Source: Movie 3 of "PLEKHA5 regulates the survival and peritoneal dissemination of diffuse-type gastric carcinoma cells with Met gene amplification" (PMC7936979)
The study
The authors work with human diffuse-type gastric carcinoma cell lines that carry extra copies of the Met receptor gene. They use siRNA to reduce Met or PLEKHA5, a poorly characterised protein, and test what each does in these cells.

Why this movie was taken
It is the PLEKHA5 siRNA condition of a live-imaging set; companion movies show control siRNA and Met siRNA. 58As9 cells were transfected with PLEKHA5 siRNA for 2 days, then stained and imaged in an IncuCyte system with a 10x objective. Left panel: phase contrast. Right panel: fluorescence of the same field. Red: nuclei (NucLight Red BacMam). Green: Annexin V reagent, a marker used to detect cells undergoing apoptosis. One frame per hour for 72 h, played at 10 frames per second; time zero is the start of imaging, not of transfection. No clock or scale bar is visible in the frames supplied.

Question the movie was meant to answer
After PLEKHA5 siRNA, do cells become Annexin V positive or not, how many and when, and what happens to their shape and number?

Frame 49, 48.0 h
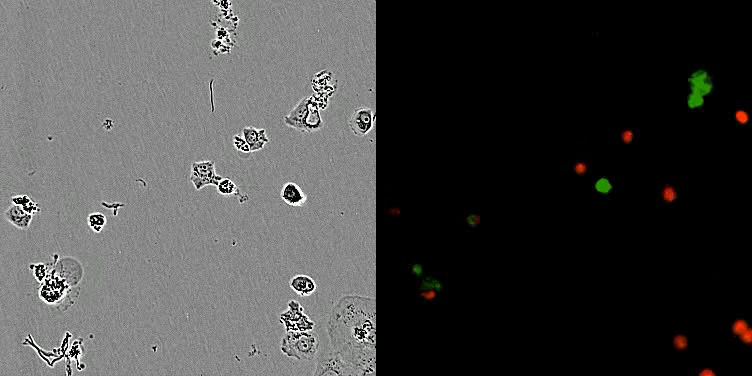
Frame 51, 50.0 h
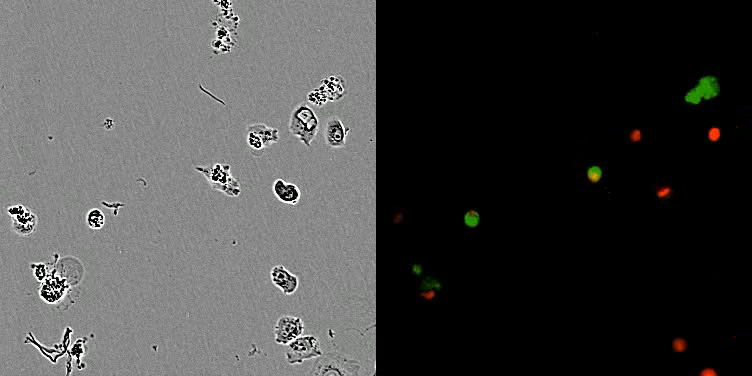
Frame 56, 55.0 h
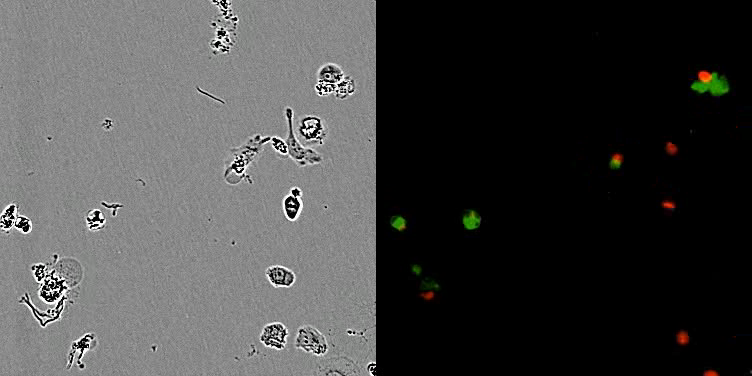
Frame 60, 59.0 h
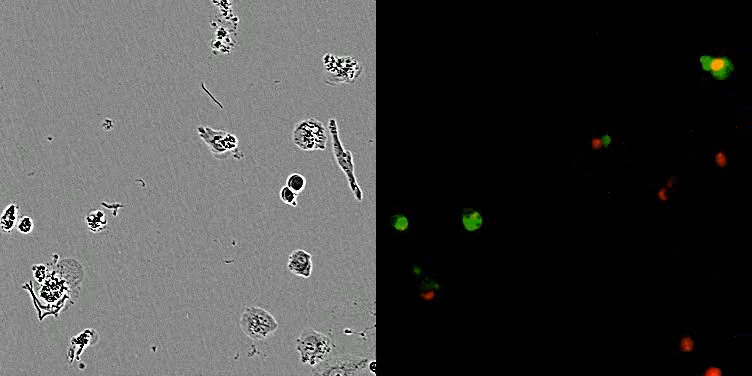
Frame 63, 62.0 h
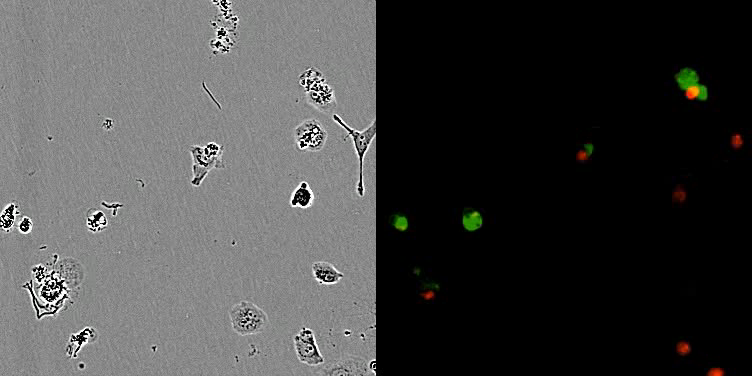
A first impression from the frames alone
A multinucleate-looking cell stays in probable mitosis for about 14 h, then exits without lasting daughters. Seen: the cell rounds at about 44 h. Its nuclear label repeatedly forms a tilting bar (clear at 47, 50, 53 and 55 h), and a knob of cytoplasm comes and goes. At 59 h it shows two bodies with a crescent and a faint nuclear piece, then one blebbing body with a single dim, small nuclear label. Known: an unsatisfied spindle checkpoint delays anaphase, and extra chromosomes or centrosomes lengthen mitosis. Notes on the companion control movie give about 2-3 h of rounding. Inference: PLEKHA5, reported to associate with microtubules in other cells, may help spindle or cortical function. The unequal nuclei alone could also explain the delay. One cell cannot separate these.

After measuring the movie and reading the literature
One cell stalls in division, then fails
In a gastric cancer culture treated to lower PLEKHA5, one cell with a misshapen nucleus stayed round for about 15 hours, probably stuck in cell division that took 12 other cells at most about 3 hours, then briefly pinched in two and ended as a single round cell that shrivelled; one cell cannot show that the treatment was to blame.

What cannot be tested comes first. The movie has no histone, tubulin or checkpoint reporter, no rescue and hourly frames, and the event is one cell. Neither the cause nor the mechanism can be judged.

A dividing cell rounds up, gathers its chromosomes into a plate, and separates them. In the PLEKHA5-siRNA movie one cell is elongated at 43 h and round in all 15 frames from 44 to 58 h. Its nuclear label forms a narrow, turning bar in 7 of those 15 frames, against 0 of 10 frames after exit and 0 of 37 frames in four other round labelled cells; an earlier measure found single-frame bars in 2 of 50 control frames. A Met-siRNA cell shows a similar bar one frame before it divides. At 59 h the target becomes two touching bodies, one holding a red crescent and one a faint red piece. An hour later there is one body, which keeps 85-92% of the original area. It stays smooth and round to 69 h, collapses at 71-72 h, and shows no Annexin V signal. A metaphase-like stall with failed cleavage fits best.

Several results go against this. Eight of 15 round frames lack a clear bar, including the two just before cleavage. The label spreads or stays blunt in most other dividing cells; a clear bar appears in 1 of 12. A phase/red test did not support a plate, though it failed on the positive control too. A control daughter stays round about 16 h, and another PLEKHA5-siRNA cell rounds for 8 h and fragments without a bar, so rounding alone proves little.

Comparison: all 12 other readable divisions have three or fewer round frames (8 control, 3 Met, 1 PLEKHA5), read by eye. Three binucleate control cells split after 2-3 h, but their nuclei looked equal, unlike the target's. One of 2 against 0 of 11 is not significant. The line also lacks working p53, so abnormal cells are expected.

The paper gives no mitotic timing. Fig. 3C does not mark this cell, and G2/M is 21% in control and 22.5% after PLEKHA5 siRNA; Fig. 6 and the supplementary figure file add no mitotic data. That counts against a common block. Nearest opened work shows variable death or slippage after drug arrest; PLEKHA5 associates with microtubules. A recalled PLEKHA5-APC/C study could not be found. What is left is one well-documented stalled cell, with its cause unknown.

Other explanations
1. Delay from a pre-existing ploidy, chromosome or centrosome defect, independent of PLEKHA5 (0.5; a cause, compatible with the mitotic reading). For: unequal nuclear bodies before entry; 58As9 cells have inactive p53 (supplement) and include multinucleate control cells. Against: 3 of 3 binucleate control cells split after 2-3 round frames, but their nuclei looked equal, so this is a weak test.
2. Not mitosis: a detached or dying cell with a shrinking nucleus (0.2). For: a second PLEKHA5-siRNA cell rounds at about 64-65 h, keeps a compact nucleus for 8 frames and fragments; bright dividing control cells fill with label, the target does not; red signal falls from the start of rounding (25,512 to 12,332). Against: that second cell has a bar in 0 of 8 frames; rotating bar and two bodies in the target.
3. Slippage, the second body being a large bleb (0.4 within the mitotic reading). For: very unequal red, membrane beads at 60-62 h. Against: separate red piece and crescent at 59 h.
4. Light or label toxicity (0.1). Against: brighter control cells divide on time.
5. Splice or tracking error at 44-72 h: not supported.

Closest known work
Nearest opened: PMC3006339 (passages): single cells in drug-induced mitotic arrest die or slip with wide variability. Same: long arrest and variable fate in one cell. Differs: antimitotic drugs, other cell lines. Left as new: only one such event in a PLEKHA5-siRNA gastric carcinoma cell.
PMC4826190 (passages): APC/C inhibition or CDC20 knockdown gives metaphase arrest and death with Bim accumulation in myeloma. Same type of arrest; different gene and cells.
PMC6721694 (passages): heat-stressed gastric and breast cancer cells show slippage, cytokinesis failure, multipolar division; different trigger.
PMC8458771 (passages): PLEKHA5 associates with microtubules; no mitotic data in the passages read.
PMC12066752 (passages): PLEKHA5 in melanoma; no mitotic result in the passages read.
PMC7936979 (source, passages and Figs 2, 3, 6): same cells; no mitotic timing.
PMC10907621 (search result only): weak APC/C activity and lethal mitotic delay.
Recalled, not found in my searches and not opened: a 2022 ACS Chemical Biology paper (Baskin laboratory) that PLEKHA5 brings APC/C to microtubules and that its knockdown delays mitosis. If correct, the gene link is already in print.

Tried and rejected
First rounded-cell detector missed the target; discarded. Second version found it in three segments (8, 4, 9 frames); longest control runs 12 and 7 frames, Met 3; it undercounts in crowded fields, so it is not a duration distribution. The long control run is a round daughter without a bar. Nuclear-split detector gave false events, including main frame 36 (an elongated large nucleus, no division); divisions were therefore read by eye, unblinded. Phase/red rotation test failed its positive control. Backward tracking failed before frame 36. The four comparison tracks in a check were picked from detector runs, not at random.

